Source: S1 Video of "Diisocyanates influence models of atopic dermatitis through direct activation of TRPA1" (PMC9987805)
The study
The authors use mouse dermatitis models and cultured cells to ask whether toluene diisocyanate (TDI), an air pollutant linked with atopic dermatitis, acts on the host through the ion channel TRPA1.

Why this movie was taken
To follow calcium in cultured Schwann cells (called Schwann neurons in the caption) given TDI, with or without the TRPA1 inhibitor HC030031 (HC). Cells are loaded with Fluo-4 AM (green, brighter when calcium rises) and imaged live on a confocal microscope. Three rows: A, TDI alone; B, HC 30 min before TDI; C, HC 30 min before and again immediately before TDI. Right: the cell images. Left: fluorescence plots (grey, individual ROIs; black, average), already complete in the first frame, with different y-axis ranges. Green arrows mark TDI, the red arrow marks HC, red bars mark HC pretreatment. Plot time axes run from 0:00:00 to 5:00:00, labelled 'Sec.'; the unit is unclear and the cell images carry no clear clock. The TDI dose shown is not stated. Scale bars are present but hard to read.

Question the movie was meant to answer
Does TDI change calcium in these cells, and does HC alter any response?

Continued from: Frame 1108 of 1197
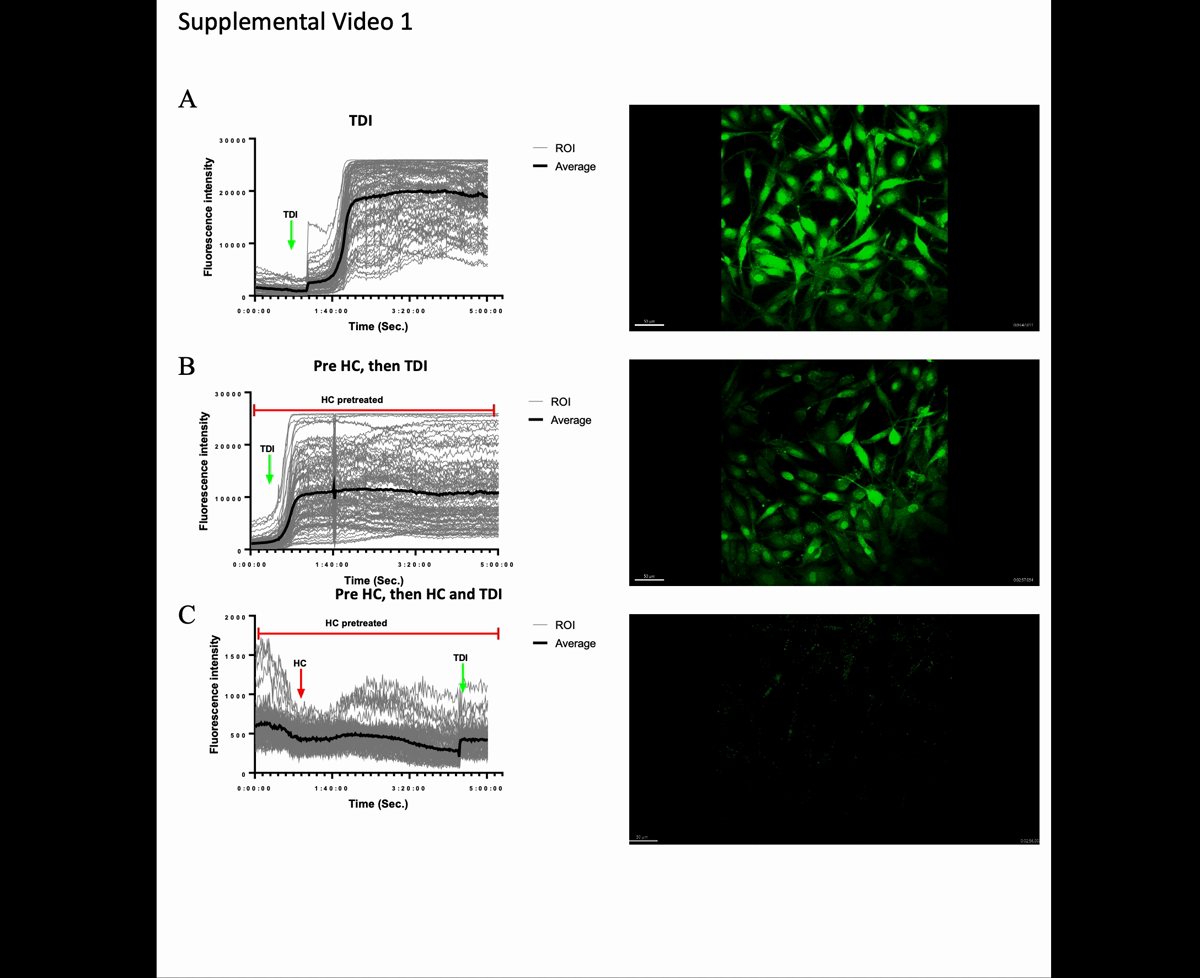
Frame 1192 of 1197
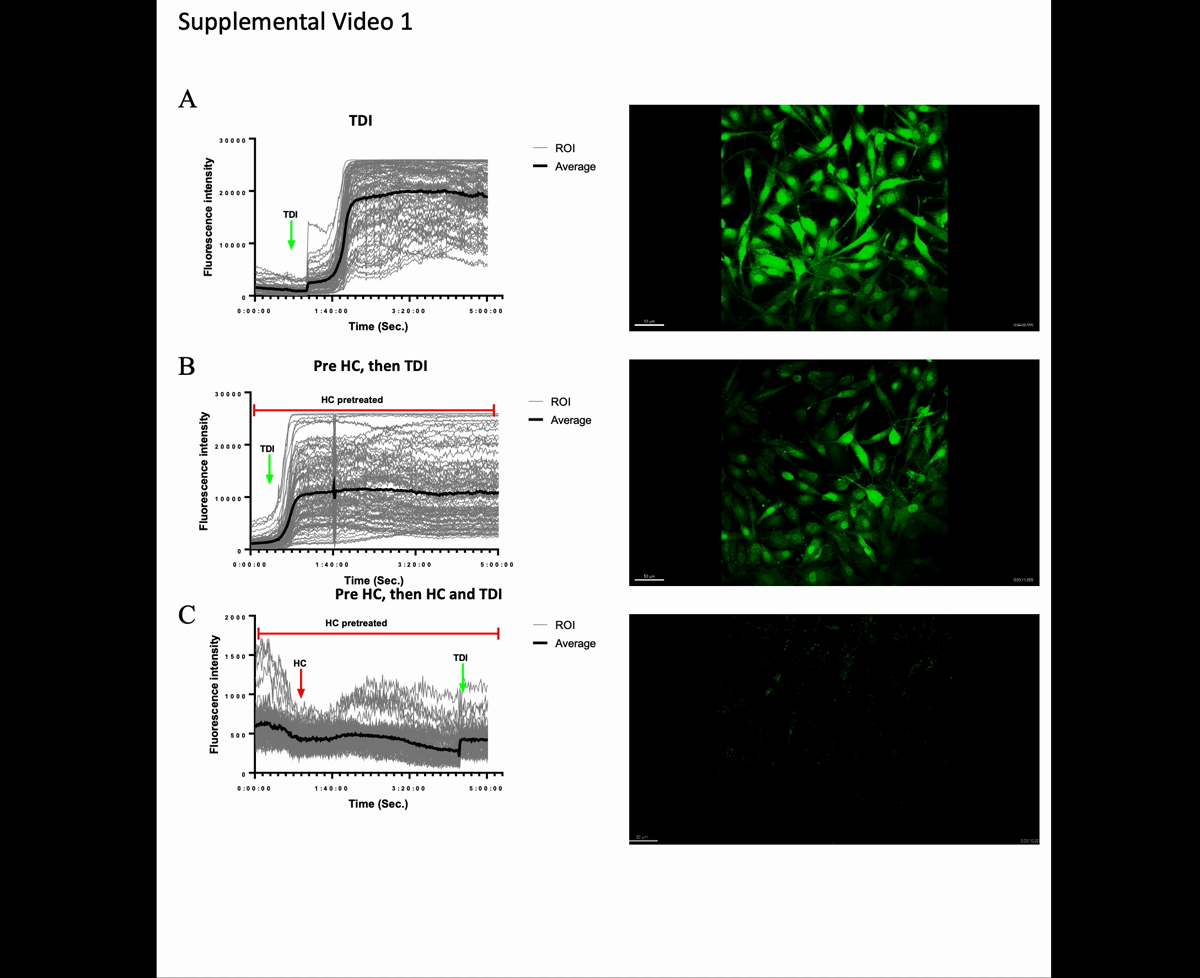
The Schwann cells in both responding rows end the movie still holding calcium high. Row A (TDI alone) and row B (HC pretreatment) keep the same strong and weak responders and intact processes over this last stretch of roughly 14 seconds, so neither group shows recovery within the few minutes filmed.

Row C cells stay as faint speckles, and their clock, near 3:10, confirms that the images all but end before TDI. Their darkness therefore shows no block. The plot adds a small abrupt step at TDI, about a hundredfold below A's rise, but only some 35 seconds follow. Row A took about a minute after its arrow to surge, so a delayed rise in C could have been missed, although B rose sooner.

The movie supports a large, lasting calcium rise after TDI that HC pretreatment alone did not prevent. B's lower average fits partial TRPA1 inhibition, but unequal dye loading could explain it too.

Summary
Resting Schwann cells keep cytosolic calcium low because pumps and exchangers offset small leaks. TDI, by covalently modifying TRPA1 or by another route, could let calcium in faster than it is cleared. Times below come from the plots and barely legible clocks, read as minutes:seconds.

With TDI alone (arrow about 0:47), row A becomes readable only about five seconds after the arrow. Fluo-4 stepped up at about 1:08, around frame 151, but cell outlines changed with it, so the focal plane probably moved. A gradual climb followed, then a surge at roughly 1:45–2:05, mostly between frames 301 and 478. Brightening continued more slowly to about frame 628, and signal stayed high to the end, near 4:00.

The HC-pretreated cells drifted up slightly before TDI (about 0:23), climbed steeply from about 0:33 (frame 250), approached a plateau by about 1:00 (frame 403) and held it to about 3:11. Both responses came up across most of the field within seconds, without a spreading wave, but their strength varied between cells. A two-second jolt in row B near 1:40 was probably mechanical.

Row C cells stayed weakly speckled, and their images ended near 3:10, before TDI at about 4:28.

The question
The movie answers this partly. TDI is followed by a large, sustained calcium rise in these Schwann cells (row A, mainly frames 301–478, lasting through 1192), although no vehicle-only control is shown. HC pretreatment alone did not prevent the rise (row B, frames 250–478). B's plotted plateau is lower, about 11,000 against 20,000, which fits partial inhibition. However, B reached half its rise about 25 seconds after its arrow and A about 70, and dye loading, saturation, focus or TDI delivery could also differ.

The images do not test repeated HC, because row C ends before TDI. Its plot shows only a small step in the brief record that follows, from weakly labelled cells. That suggests strong block without establishing it, and TRPA1's role remains unproven here. In other work, HC030031 attenuated the response of cultured Schwann cells to a standard TRPA1 agonist (PMC5709495), so block is plausible.

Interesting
1. The TDI-alone trace has two phases, an abrupt step and then a surge about 40 seconds later. In the images the step brightens the field unevenly and the star-shaped cell loses its spread arms within about a second. I am fairly confident it is mostly a focus shift, perhaps from adding fluid. Row C's plotted step at TDI could be the same, but cannot be checked in the images. Vehicle addition, autofocus and a calcium-insensitive reference dye would settle this.

2. Calcium stays high for about two minutes or more without oscillation or recovery, although high calcium inactivates TRPA1 in other cells (PMC5362816). I am confident of the persistence, but not of its cause: lasting channel modification, store-operated entry or weakened pumps. TDI washout, adding EGTA or HC during the plateau, and TRPA1-knockout cells would test these, with later viability assays for toxicity.

3. During the surge many nuclei are first outlined by a bright rim and fill a few seconds later (row A, about frames 440–470; row B, about 301–375). Calcium probably rises around the nucleus and then spreads into it, where it could alter transcription. My confidence is moderate, because Fluo-4 behaves differently in nuclei and focus drifted. Nuclear- and cytosol-targeted calcium sensors in z-stacks would test it.

